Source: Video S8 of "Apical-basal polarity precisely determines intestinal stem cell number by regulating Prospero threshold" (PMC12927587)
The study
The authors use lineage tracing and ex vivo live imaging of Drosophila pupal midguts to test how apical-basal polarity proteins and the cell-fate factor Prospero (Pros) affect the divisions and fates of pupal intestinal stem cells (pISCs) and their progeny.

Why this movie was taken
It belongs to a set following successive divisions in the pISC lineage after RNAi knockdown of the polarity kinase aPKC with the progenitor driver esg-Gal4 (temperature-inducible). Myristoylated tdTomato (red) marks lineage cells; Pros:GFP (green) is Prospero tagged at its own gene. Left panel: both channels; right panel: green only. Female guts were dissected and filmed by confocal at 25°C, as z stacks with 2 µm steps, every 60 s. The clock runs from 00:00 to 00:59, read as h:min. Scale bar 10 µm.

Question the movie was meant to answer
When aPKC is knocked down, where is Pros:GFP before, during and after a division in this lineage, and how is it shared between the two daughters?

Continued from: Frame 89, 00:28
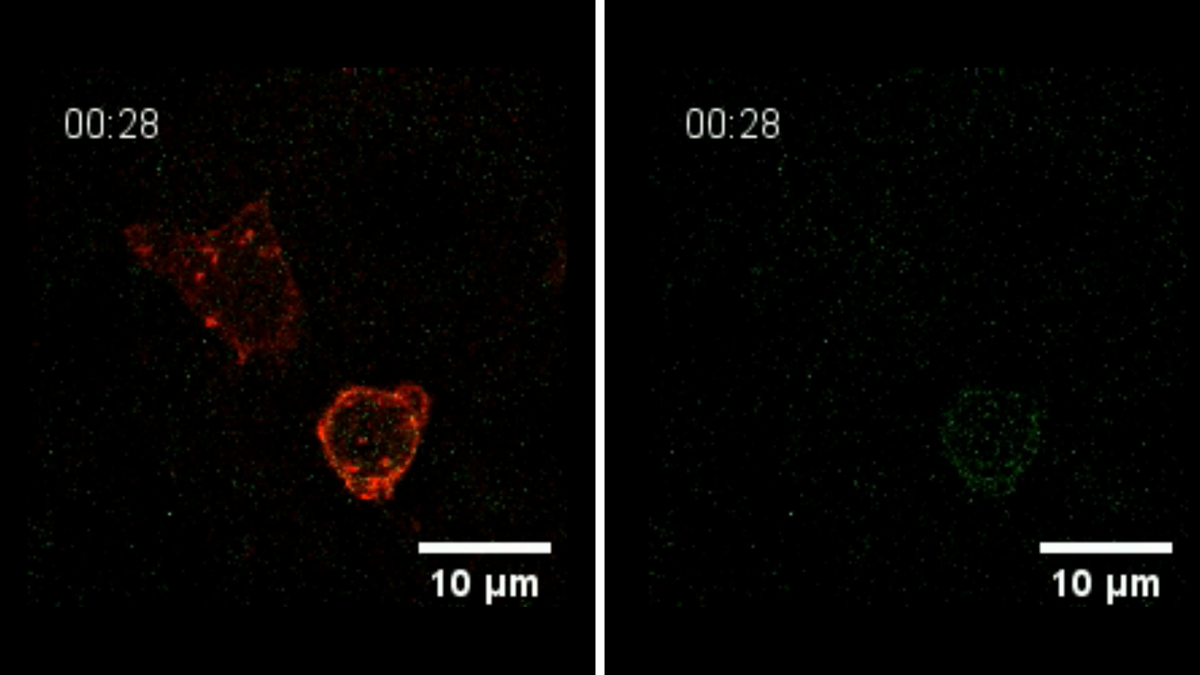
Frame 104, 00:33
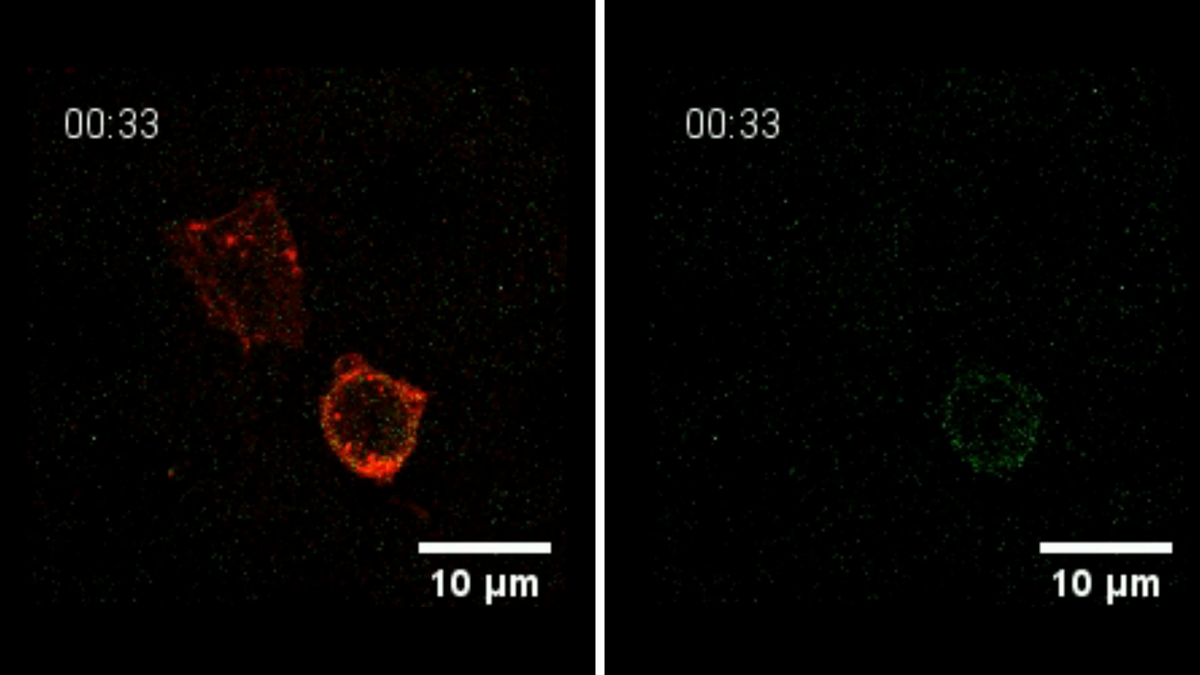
The Pros-positive cell remains in mitosis, about 22 minutes after it began to round, and its cortex repeatedly fails and repairs itself without cleaving. The flank bleb collapses by 00:29 into a dense tdTomato-rich cap and is almost flat by 00:30. It swells again at the same site by 00:31, crumples into folds by 00:32 and leaves a pointed remnant at 00:33, when a new bleb rises on the neighbour-facing side. Each cycle lasts only two to three minutes, which fits pressure-driven detachment followed by actomyosin recovery. Reuse of the site suggests that a repaired cortex can stay weak for a while.

The body stays nearly round, so the cell is probably still waiting for its chromosomes to align before anaphase. Pros:GFP still rings it, with a dimmer centre at 00:30 and 00:33. Brief local brightening does not settle into a crescent, so unpolarized Pros remains the better reading. The Pros-negative neighbour shortens its far process, probably by ordinary protrusion turnover.

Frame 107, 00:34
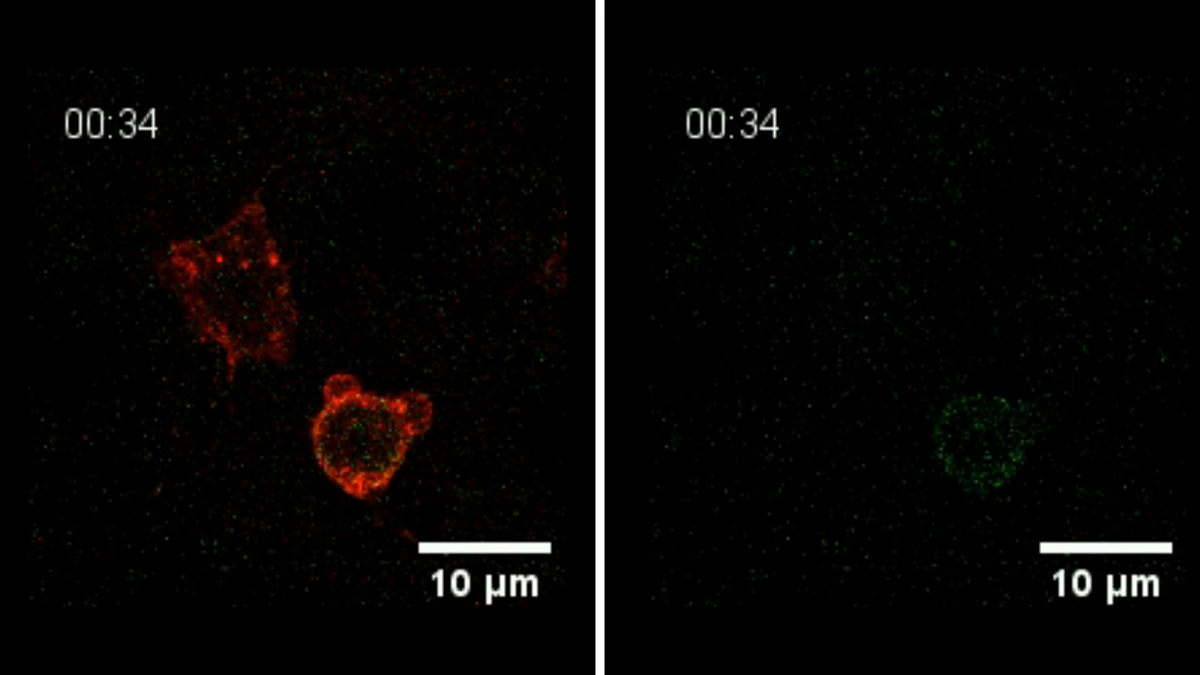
The Pros-positive cell is still in mitosis without a furrow, but its cortex now gives way at two places at once. The neighbour-facing bleb swells to a rounded dome nearly 3 µm across, and the pointed remnant on the flank re-inflates within a minute into another of about 3 µm. This third swelling at the flank strengthens the idea that a repaired patch stays weak. Cytoplasmic pressure is probably outpacing actomyosin repair for the moment. Both blebs lie on the half of the cell away from the retraction fibre, whose base keeps its thick, folded membrane. Higher tension near anaphase could do this, but the round body shows no elongation to support it.

Pros:GFP is sparse in both blebs, as expected if it is bound to the cortex left behind. Its ring is as strong as a minute ago around the body, while the interior is slightly more speckled, a difference too close to the noise to show release. No crescent appears. The Pros-negative neighbour lengthens a thin process from the corner nearest the dividing cell, still in apparent interphase.

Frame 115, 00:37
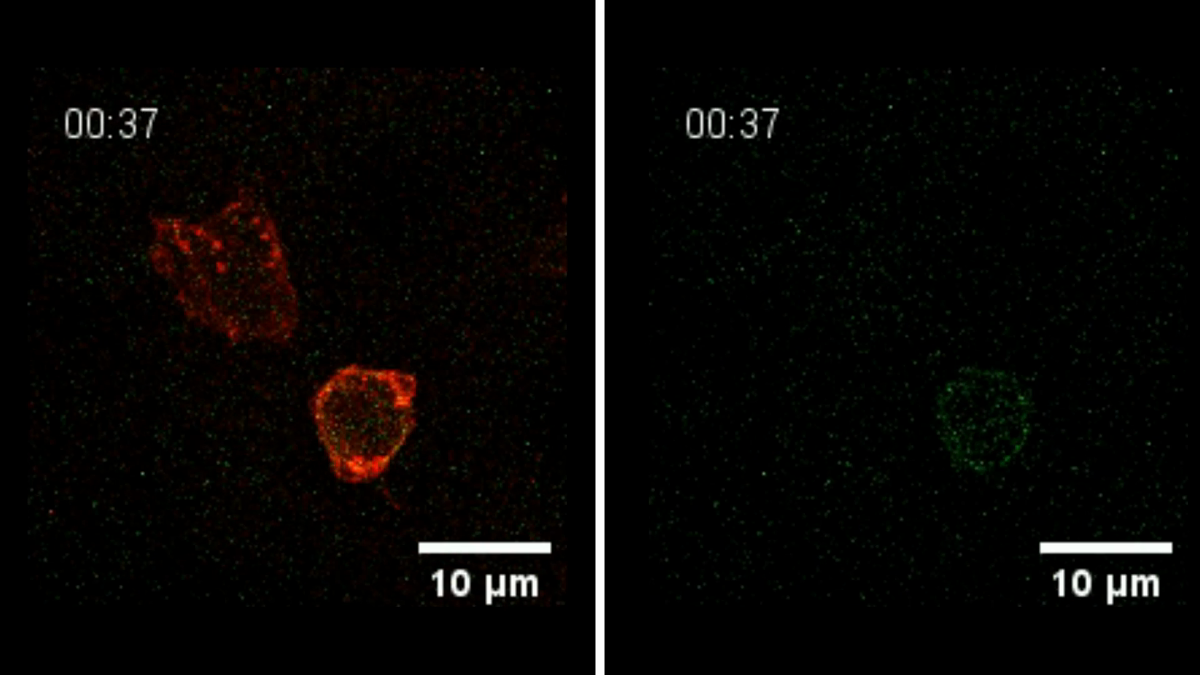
The Pros-positive cell regains control of its surface but still does not cleave, 26 minutes after it began rounding. Both blebs shrink together within a minute, as pressure shifts toward the retraction-fibre end, where a third bulge swells at 00:35 and condenses into a thick membrane cap by 00:36. Cytoplasm squeezed from the closing blebs may have inflated it, since all three share one pressurized interior. By 00:37 the neighbour-facing side is smooth, while the flank keeps a small, folded remnant.

Pros:GFP lines most of the outline, including the side where the neighbour-facing bleb has closed, so Pros probably stays with, or rebinds, the repaired cortex. The centre, however, is now less dim than earlier in mitosis, at roughly two-thirds of the ring's strength by 00:36-00:37. Some Pros may be loosening from its tether, though the signal is weak. No stable crescent forms. The body is slightly longer toward the cap, but the cap itself accounts for this, so it is not evidence of anaphase.

The Pros-negative neighbour withdraws its newly lengthened process within a minute, which is ordinary protrusion turnover.

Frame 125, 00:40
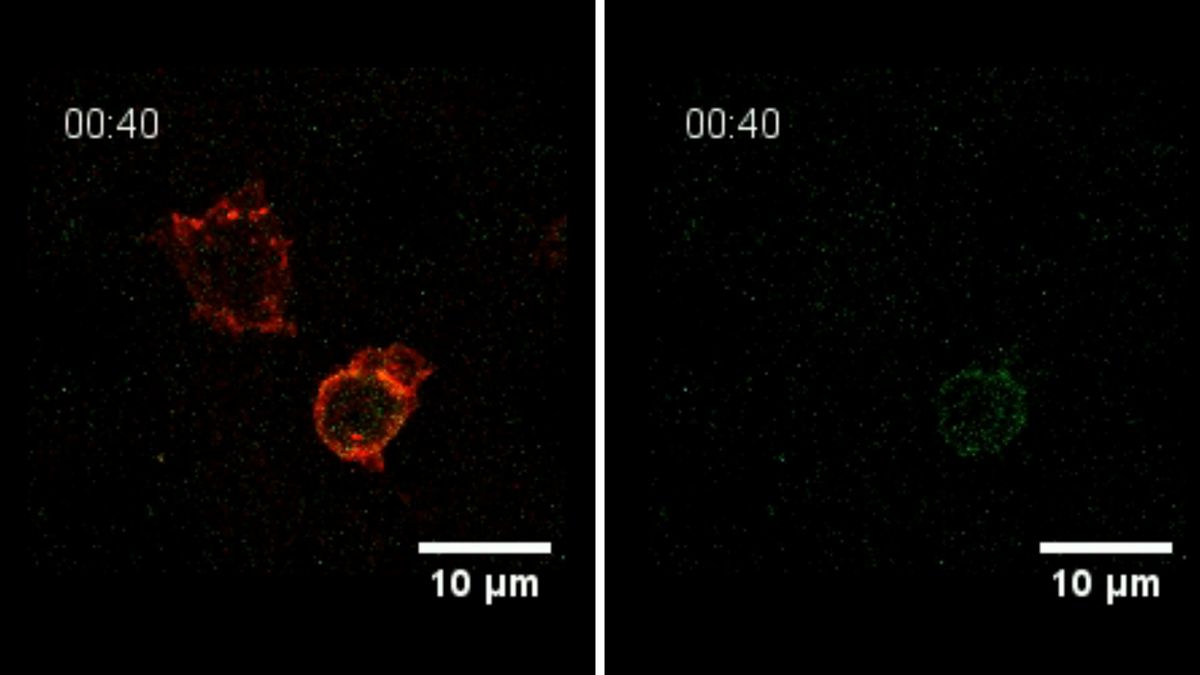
The Pros-positive cell remains in mitosis without a furrow, 29 minutes after it began to round, and its surface is failing again on the same flank. The cortex is smoothest at 00:38, with only a small flank remnant. By 00:39 two adjoining blebs rise there and on the nearby neighbour-facing side, and they persist, more folded, at 00:40. The thick membrane cap at the retraction-fibre end shrinks to a pointed remnant meanwhile, probably because pressure and slack membrane are again redistributed between weak sites.

A tdTomato-rich line separates the blebs from the body. It is unlikely to be a new daughter boundary: the body stays round, about 7 µm across, and never elongated. More likely, membrane is folded at the bleb base, or blebs overlap the body edge in depth.

Pros:GFP follows this line and rings the body, with only sparse signal in the blebs, as expected of cortical tethering. Its centre dims at 00:38 but fills with speckle at 00:39-00:40, reaching much of the ring's strength. Pros may be partly leaving the cortex, although a shift in focus is not excluded. No stable crescent forms. The Pros-negative neighbour stays angular, rearranging only its puncta and edges.

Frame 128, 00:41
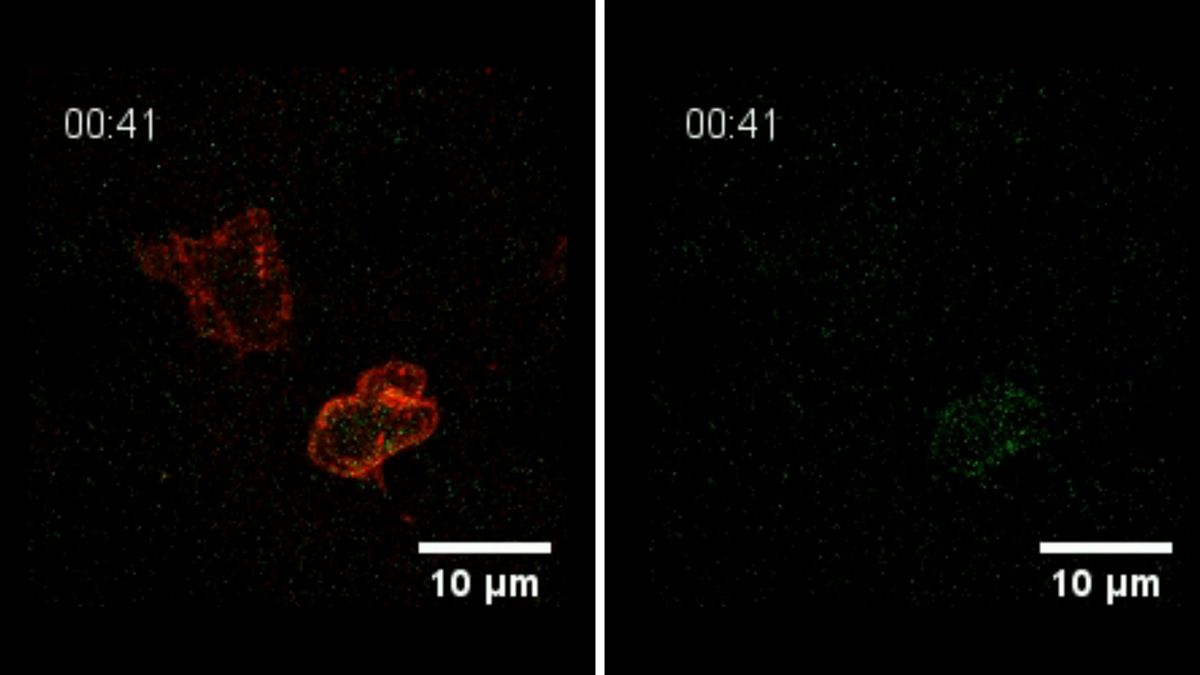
The Pros-positive cell has probably entered anaphase and begun to cleave, about 30 minutes after it started rounding. Within one minute its nearly round, 7 µm body stretches to about 10 µm, the first clear elongation, as expected when the spindle lengthens and the poles relax. A short tdTomato-rich line reaches inward near the retraction fibre, opposite dense membrane at the bleb's base, suggesting an actomyosin furrow closing from two sides. A bleb about 5 µm wide still bulges beside this probable furrow, so another distorted bleb remains possible until the constriction deepens.

The fibre now attaches near the waist, so my 00:23 guess of a division axis along it looks wrong.

Pros:GFP appears as speckle through both halves, with a weaker ring. This could be early release from the cortex, or a different optical section. Neither half is clearly favoured, which hints at equal sharing, but the daughters are not yet separate. The Pros-negative neighbour extends a broad process from its far corner, still in apparent interphase.

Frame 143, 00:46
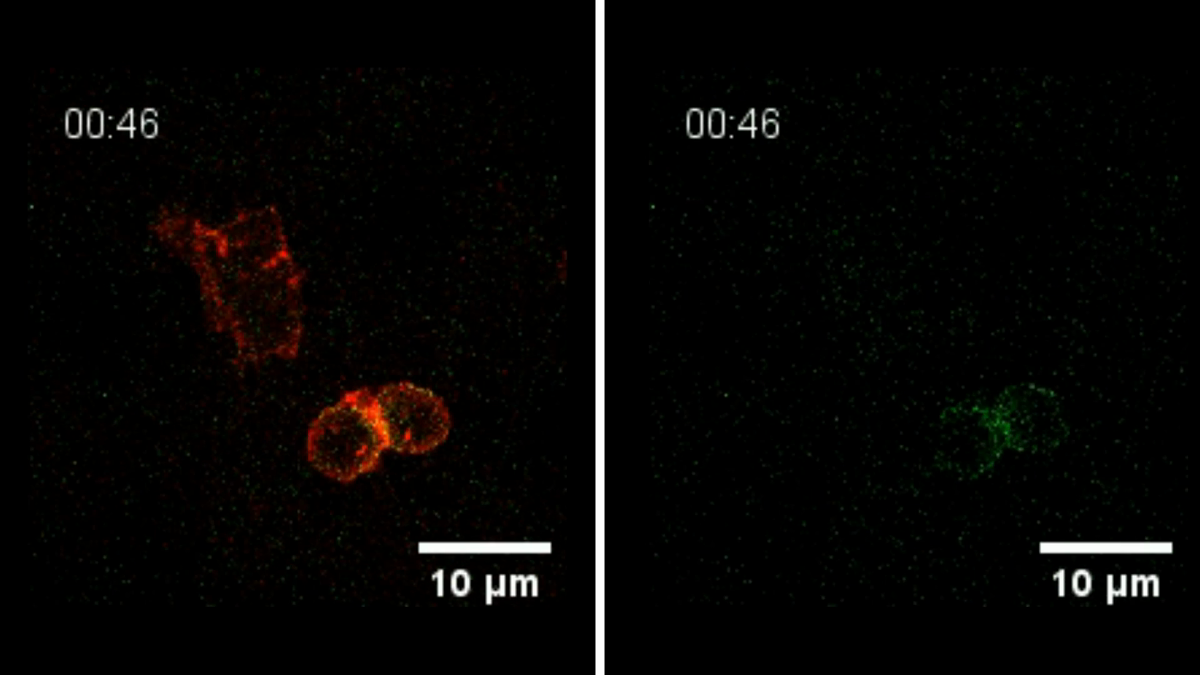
The Pros-positive cell divides into two daughters of nearly equal size, and both inherit cortical Pros. The furrow deepens from both sides by 00:42, confirming the 00:41 reading. The body is two-lobed by 00:43 and forms two round cells from 00:44, so ingression takes about three minutes after a half-hour mitosis. The blebs around the far daughter vanish by 00:44, probably as cortical tension recovers after anaphase. By 00:46 the daughters, each 5-6 µm across, press together along a tdTomato-rich contact, but closure of the midbody cannot be judged.

Pros:GFP rings both daughters, so the speckle at 00:41 was not lasting release. It brightens first in the furrow at 00:43, and by 00:46 their contact is more than three times as bright as their outer rims, more than two apposed cortices would give, so Pros probably gathers at the cleavage plane. Neither daughter is clearly favoured, and their centres stay dim.

The division lies largely in the imaging plane, so a crescent aligned with this axis should have been seen from the side, unless the spindle rotated late. That favours unpolarized Pros, as expected after aPKC loss. An enteroendocrine mother cell would also divide symmetrically, but the companion movies' strongly Pros-positive dividing cells, probably such mothers, fill with Pros at mitosis instead of forming this hollow ring. The neighbour remains Pros-negative.

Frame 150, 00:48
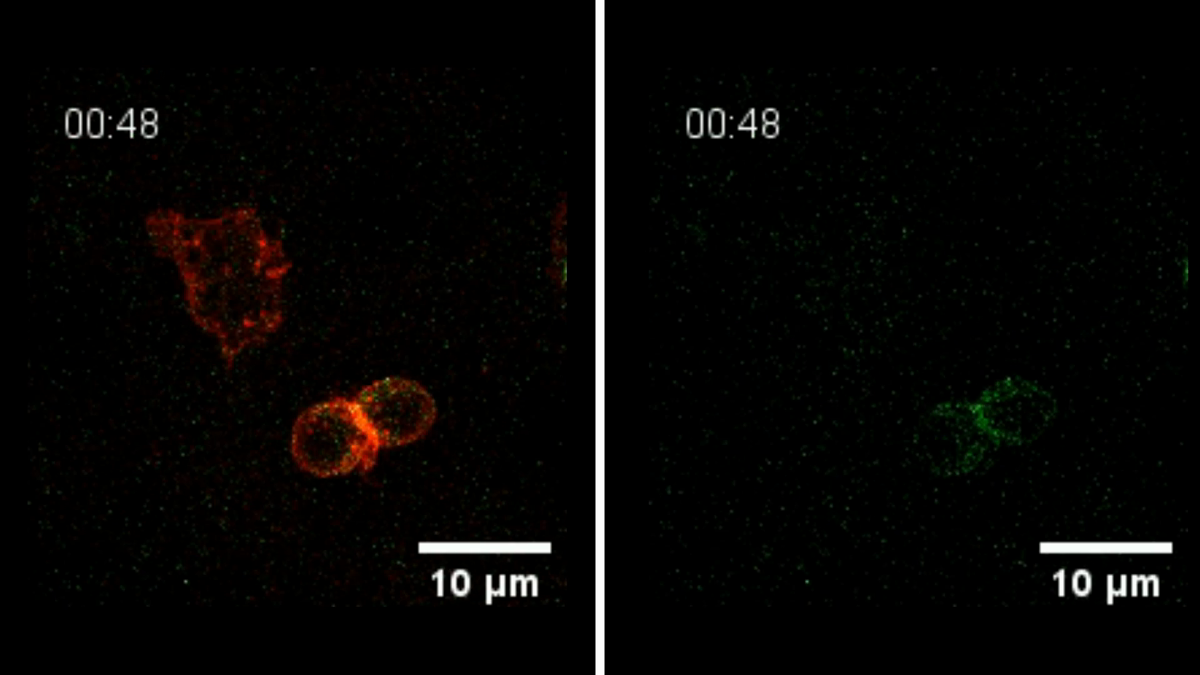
The two daughters stay rounded and pressed together, keeping Pros at their cortices several minutes after cleavage. Their shared contact still carries the strongest tdTomato signal, but the surface beside it is unsettled. The membrane cap at one end of the contact flattens by 00:47 as a bulge swells at the other, and by 00:48 that bulge has collapsed into a small folded fringe. Local actomyosin contraction during late cytokinesis probably drives this, although abscission cannot be judged.

Pros:GFP still outlines both daughters, while their centres stay dim. Nuclear re-entry is therefore not yet visible, probably because Pros has not been released from its cortical tether or the nuclei are still reassembling. The daughter farther from the neighbour looks slightly brighter at 00:48, but at this noise level, and with possible differences in focal depth, this does not establish unequal inheritance.

The Pros-negative neighbour draws one corner into a short point toward the daughters, as expected of interphase protrusion turnover.

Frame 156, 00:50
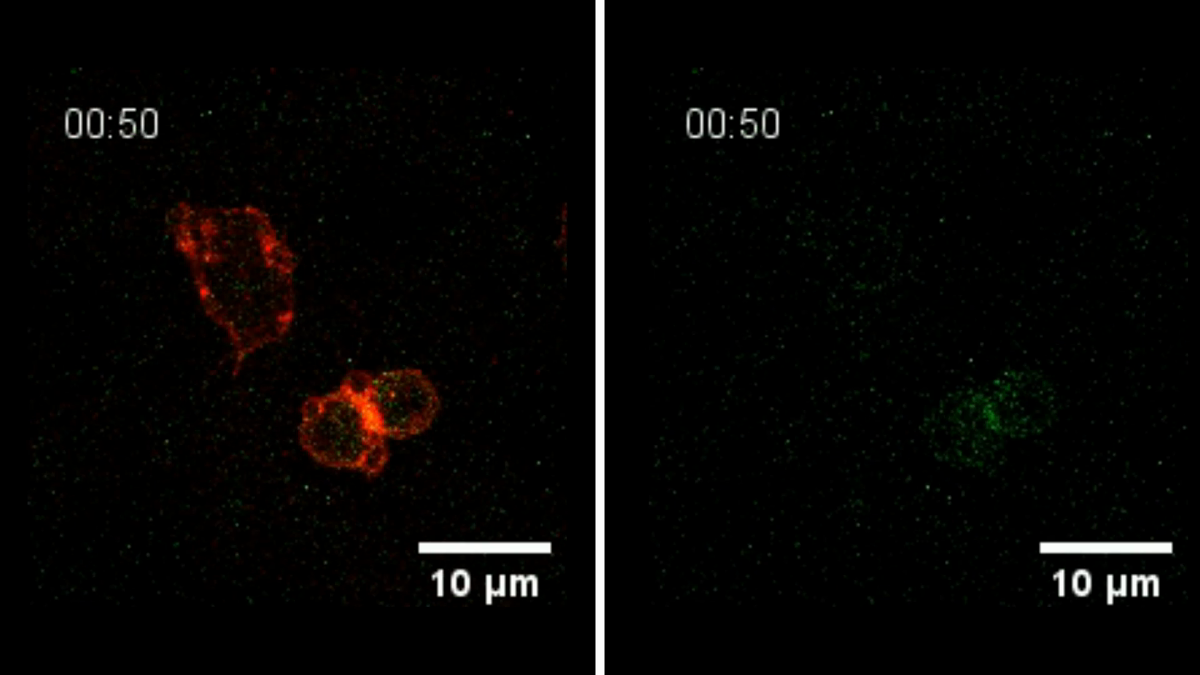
The two daughters resume blebbing around their shared contact, and Pros may be starting to leave their cortices. The folded fringe at one end of the contact re-inflates by 00:49 into a bleb about 2 µm wide. By 00:50 it is smaller and creased, another bleb stands at the opposite end, and a third rises on the near daughter's side facing the neighbour. Contraction at the late cytokinetic junction probably raises pressure while the cortices are still being rebuilt, so 00:44 was only a pause in blebbing. Abscission remains unresolved.

Pros:GFP still marks the contact, but its rings become less distinct and speckle now fills both cell bodies, including their formerly dim centres. This could be release from the cortical tether ahead of nuclear re-entry. However, similar speckle at 00:41 proved transient, and no compact nuclear patch has formed. Neither daughter is clearly favoured.

The Pros-negative neighbour extends its short point into a thin process that forks at the tip, as expected of interphase protrusion.

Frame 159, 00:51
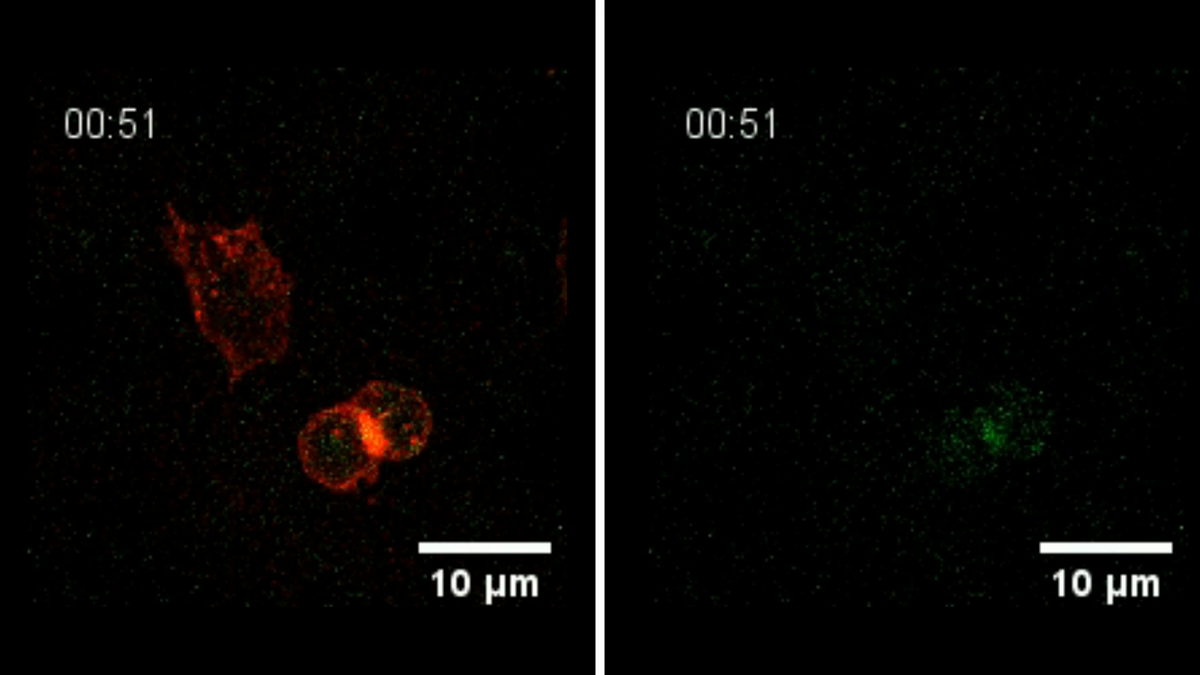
The two daughters bring their surfaces back under control and fit together more closely, while Pros remains mostly outside any clear nuclear patch. Within a minute the neighbour-facing bleb and the bleb at one end of the contact disappear, and the one at the other end shrinks to a ragged fringe. Actomyosin has probably rebuilt beneath them, as in earlier cycles. tdTomato condenses into a thick, short band at the contact, where the two membranes and any membrane delivered for late cytokinesis would overlap; abscission still cannot be judged. Small tdTomato puncta in both daughters may be endocytic vesicles returning after mitosis.

Pros:GFP is strongest at this contact, with weak outer rings and speckle inside both cells. A faint central cluster in the near daughter could be early nuclear re-entry, but is too close to noise to call. The Pros-negative neighbour's membrane looks grainier, suggesting a slight focal shift, so fine Pros differences between daughters are unreliable here.

